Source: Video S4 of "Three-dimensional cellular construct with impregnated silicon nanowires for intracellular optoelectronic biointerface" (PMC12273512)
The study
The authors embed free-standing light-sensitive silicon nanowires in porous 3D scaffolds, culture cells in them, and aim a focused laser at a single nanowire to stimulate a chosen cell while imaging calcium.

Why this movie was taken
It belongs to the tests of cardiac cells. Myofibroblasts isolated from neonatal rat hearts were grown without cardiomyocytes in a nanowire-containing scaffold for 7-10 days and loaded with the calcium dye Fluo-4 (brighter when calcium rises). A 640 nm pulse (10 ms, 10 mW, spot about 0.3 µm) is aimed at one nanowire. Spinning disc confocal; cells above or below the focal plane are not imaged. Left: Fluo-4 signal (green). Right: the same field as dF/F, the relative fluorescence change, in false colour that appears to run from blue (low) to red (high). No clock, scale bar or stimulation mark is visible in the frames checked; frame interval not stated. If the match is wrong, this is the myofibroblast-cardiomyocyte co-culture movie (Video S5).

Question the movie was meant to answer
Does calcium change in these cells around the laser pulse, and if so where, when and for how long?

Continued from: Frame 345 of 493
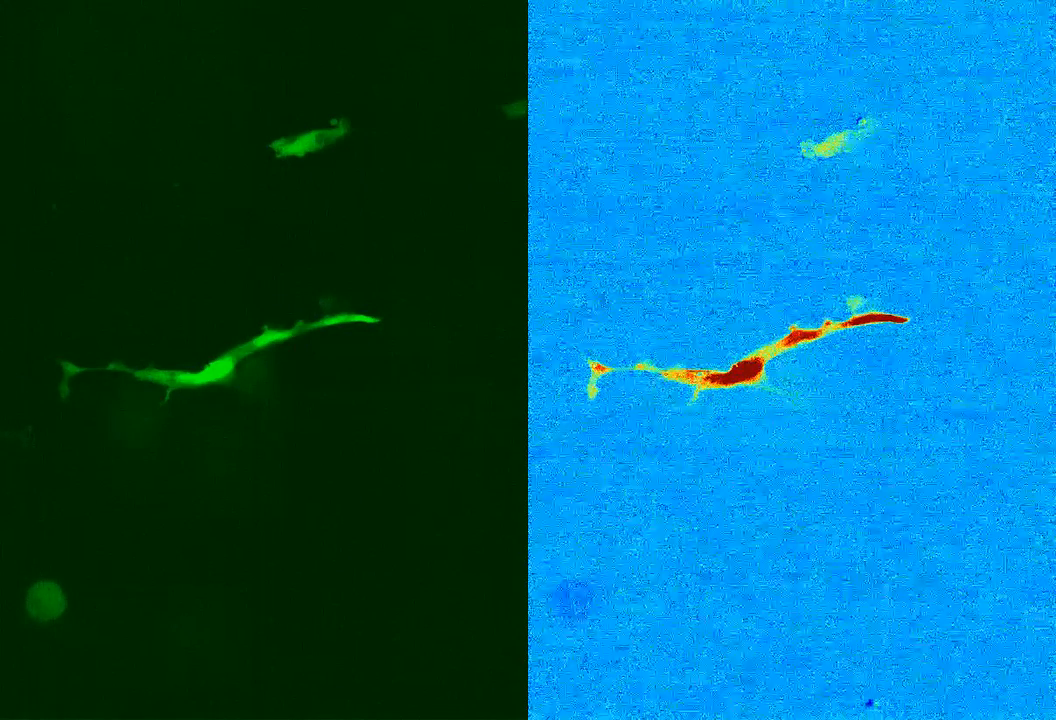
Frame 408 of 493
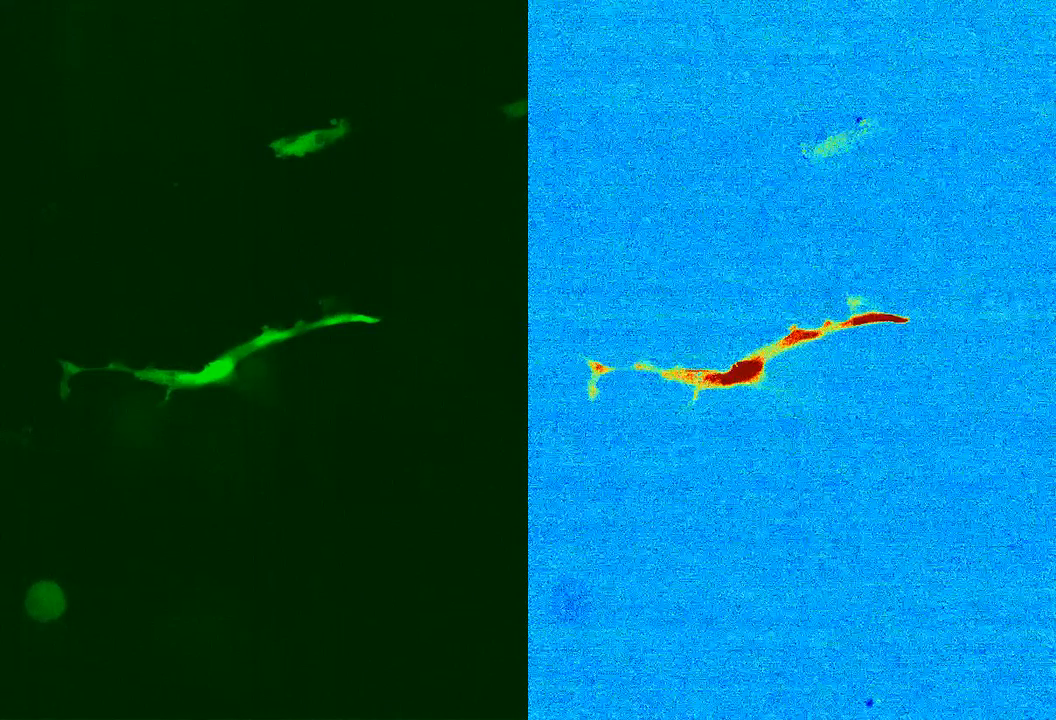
The ragged cell has passed its peak and is lowering its calcium again, while the elongated myofibroblast still holds its plateau. Relative fluorescence across the ragged body peaks near frames 340 to 350 and then declines, leaving roughly 60 to 70% of the peak gain at the end. A slow, modest rise and fall fits a transient response, perhaps to ATP that is being broken down or to receptors desensitising, with SERCA and PMCA clearing the calcium. The spot of loss at its far end persists unchanged while the body's gain falls, so a fixed shift in position is not what drives the transient. A focus change is harder to exclude, so recruitment remains likely rather than proven.

In the elongated cell, the thick middle and distal process remain at the top of the scale. The swelling's saturated area shrinks by about 40% in this interval and its Fluo-4 falls with it, so clearance there is slow but real. The neighbour's recovery shows that sustained high calcium is not common to both cells, favouring continuing entry or impaired removal in the elongated one. The round cell stays slightly below baseline.

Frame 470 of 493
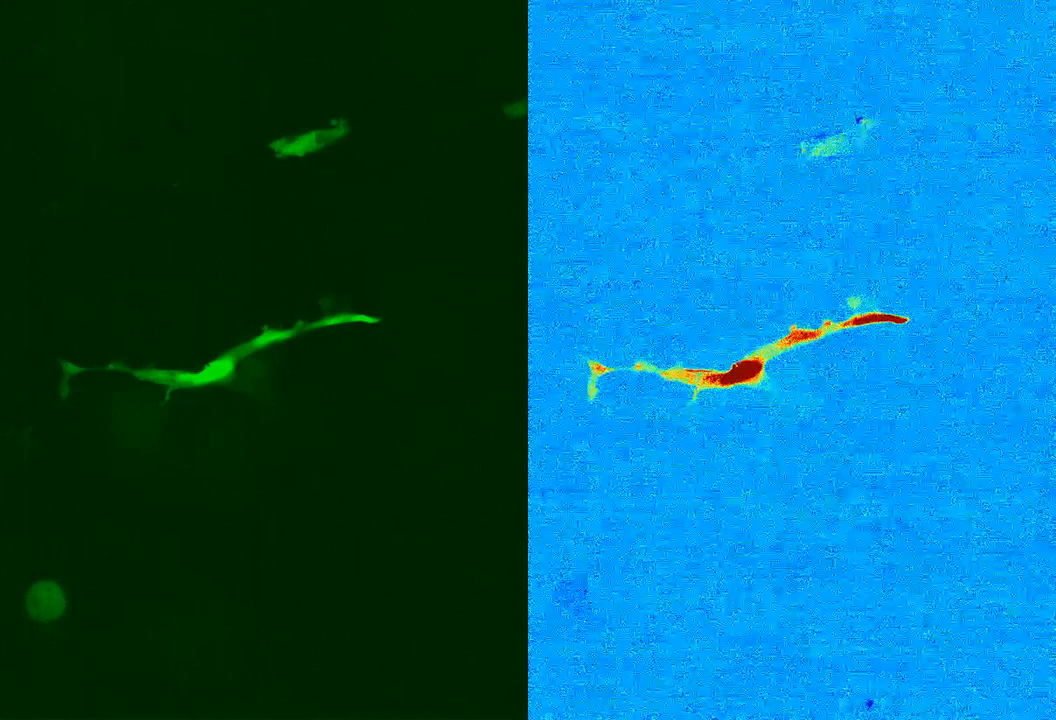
The elongated myofibroblast keeps its calcium high to the end of this interval, with only slow, local clearance. Relative fluorescence stays at the top of the scale in the thick middle and distal process, while the swelling loses a little more of its saturated area and the fork stays partly raised. The swelling's continued decline supports pumps slowly gaining there. The middle, where the rise began, loses saturation only at its margins, which fits a lasting leak or store-operated entry there, or pumps that can no longer cope. Fluo-4 is retained and the outline is intact, with both ends holding position to within about 0.1% of the cell's length, so the cell has not visibly ruptured or shortened.

The ragged cell's gain falls to about a third of its peak by frame 450 and then levels. What remains sits along one flank, while weaker losses appear along the opposite flank, so a small displacement shapes the residual pattern. Summed over the whole cell a gain of about 5 to 6% remains, which displacement alone would not give. Recovery may therefore be incomplete, or the focus may have changed. The round cell remains slightly below baseline.

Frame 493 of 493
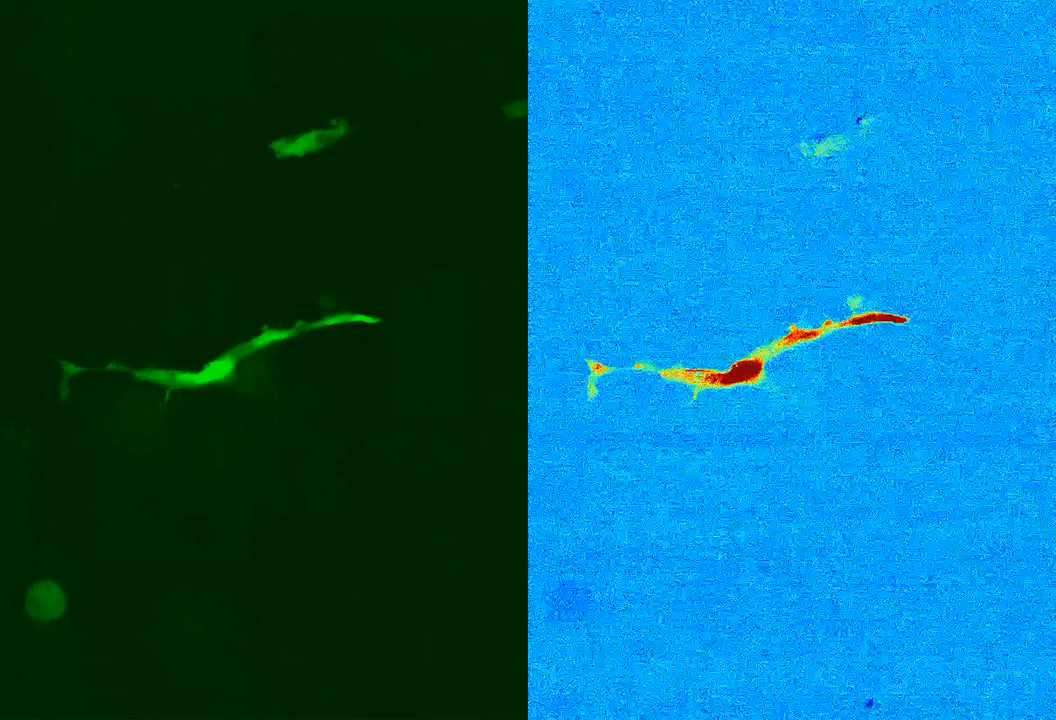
The elongated myofibroblast ends the movie without recovering, its calcium still high about 400 frames after the rise began. Relative fluorescence stays at the top of the scale in the thick middle and distal process, while the swelling and fork remain partly raised with little further change. Supply and removal therefore remain nearly balanced. Continued entry, through store-operated channels or a membrane leak, probably sustains this better than one store release, but impaired pumping is also possible. Retained dye and an intact outline argue against gross rupture, though not against lasting injury. The plateau is not inevitable: in another movie from this study, the responding cell returned to its starting level some 220 frames after onset.

The ragged cell keeps a weak, patchy net gain, with smaller losses along its flank. Slight movement shapes this pattern, but its earlier whole-cell rise and fall is probably a real, delayed response, still unproven as recruitment. The round cell stays slightly below baseline.

The movie thus shows one clear, focal, long-lasting calcium response that fills a single cell, with at most weak, later transients in two neighbours. With no pulse mark, its link to the laser rests on the abrupt local onset and on that onset coming after the same number of baseline images as in two companion movies; nothing here tests whether the nanowire was required.

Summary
Cardiac myofibroblasts keep resting calcium low by pumping it into the endoplasmic reticulum and out of the cell, and raise it by store release or membrane entry. No frame interval is given, so times are frame numbers; the movie repeats images, so its 493 frames hold about 303 recorded ones. The cells stayed quiet until frame 82. By frame 83, one recorded image later, the elongated myofibroblast had raised calcium in its thick middle. The rise entered both processes by frame 99, neared the distal tip by 121, and covered the visible length by 147-157, though the distal process climbed until about 200 and the fork until about 280. With background subtracted, the early gradient fell away from the middle, as supply from there predicts; only later did the distal process exceed the stretch feeding it. Calcium then stayed high to frame 493, with slow loss in the swelling, the stretch beside the middle and the broad part before the neck, beginning by about 220. A cell at the field edge brightened weakly from about 115 to 220, and the ragged cell from about 245, peaking near 345. The round cell never rose.

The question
The movie answers partly. Calcium clearly changes: one myofibroblast responds, starting in its middle at frame 83, filling its length over the next 75 to 140 frames and remaining high at 493, so the full duration is unknown. No pulse mark is visible, but the onset follows about 50 baseline images, as in two companion movies from this study, which ties it firmly to a scheduled pulse. No wire-free control is shown, so the nanowire's part is not tested. Two neighbours show weak whole-cell gains of about 15% that rise and fall later; spread to them is plausible but unproven. Without a frame interval, speed and duration in seconds cannot be given, and the saturated scale hides peak size in the middle.

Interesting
First, calcium stayed high for about 400 frames without visible shortening, whereas the responding cell in a companion movie recovered in about 220. This could reflect store-operated entry, large in human ventricular fibroblasts (PMC5374400), a membrane leak or failing pumps, with contraction perhaps resisted by the scaffold. The plateau is near certain; its cause is not. Calcium-free medium, Orai blockers, a membrane-integrity dye and traction measurements would separate these.

Second, the ragged cell rose slowly and fell while its neighbour stayed high and the round cell dimmed, and the farther field-edge cell rose earlier. ATP recruits neighbours of wounded kidney epithelial cells (PMC5769656), but the order here does not fit one messenger spreading evenly. I am moderately sure the ragged rise is real, because movement is too small to explain it, and less sure of the edge cell; a focus change is the main alternative. Apyrase, gap-junction blockers and volumetric imaging with a calcium-insensitive dye would test this.

Third, after slowing at first, the leading edge kept a steady pace into the distal process, which finally exceeded its feeding stretch by about a quarter. This hints at local store release helping diffusion. My confidence is low, because calcium collecting at a closed end could look similar. Blocking IP3 receptors or emptying stores with thapsigargin, with a ratiometric dye, would test it.

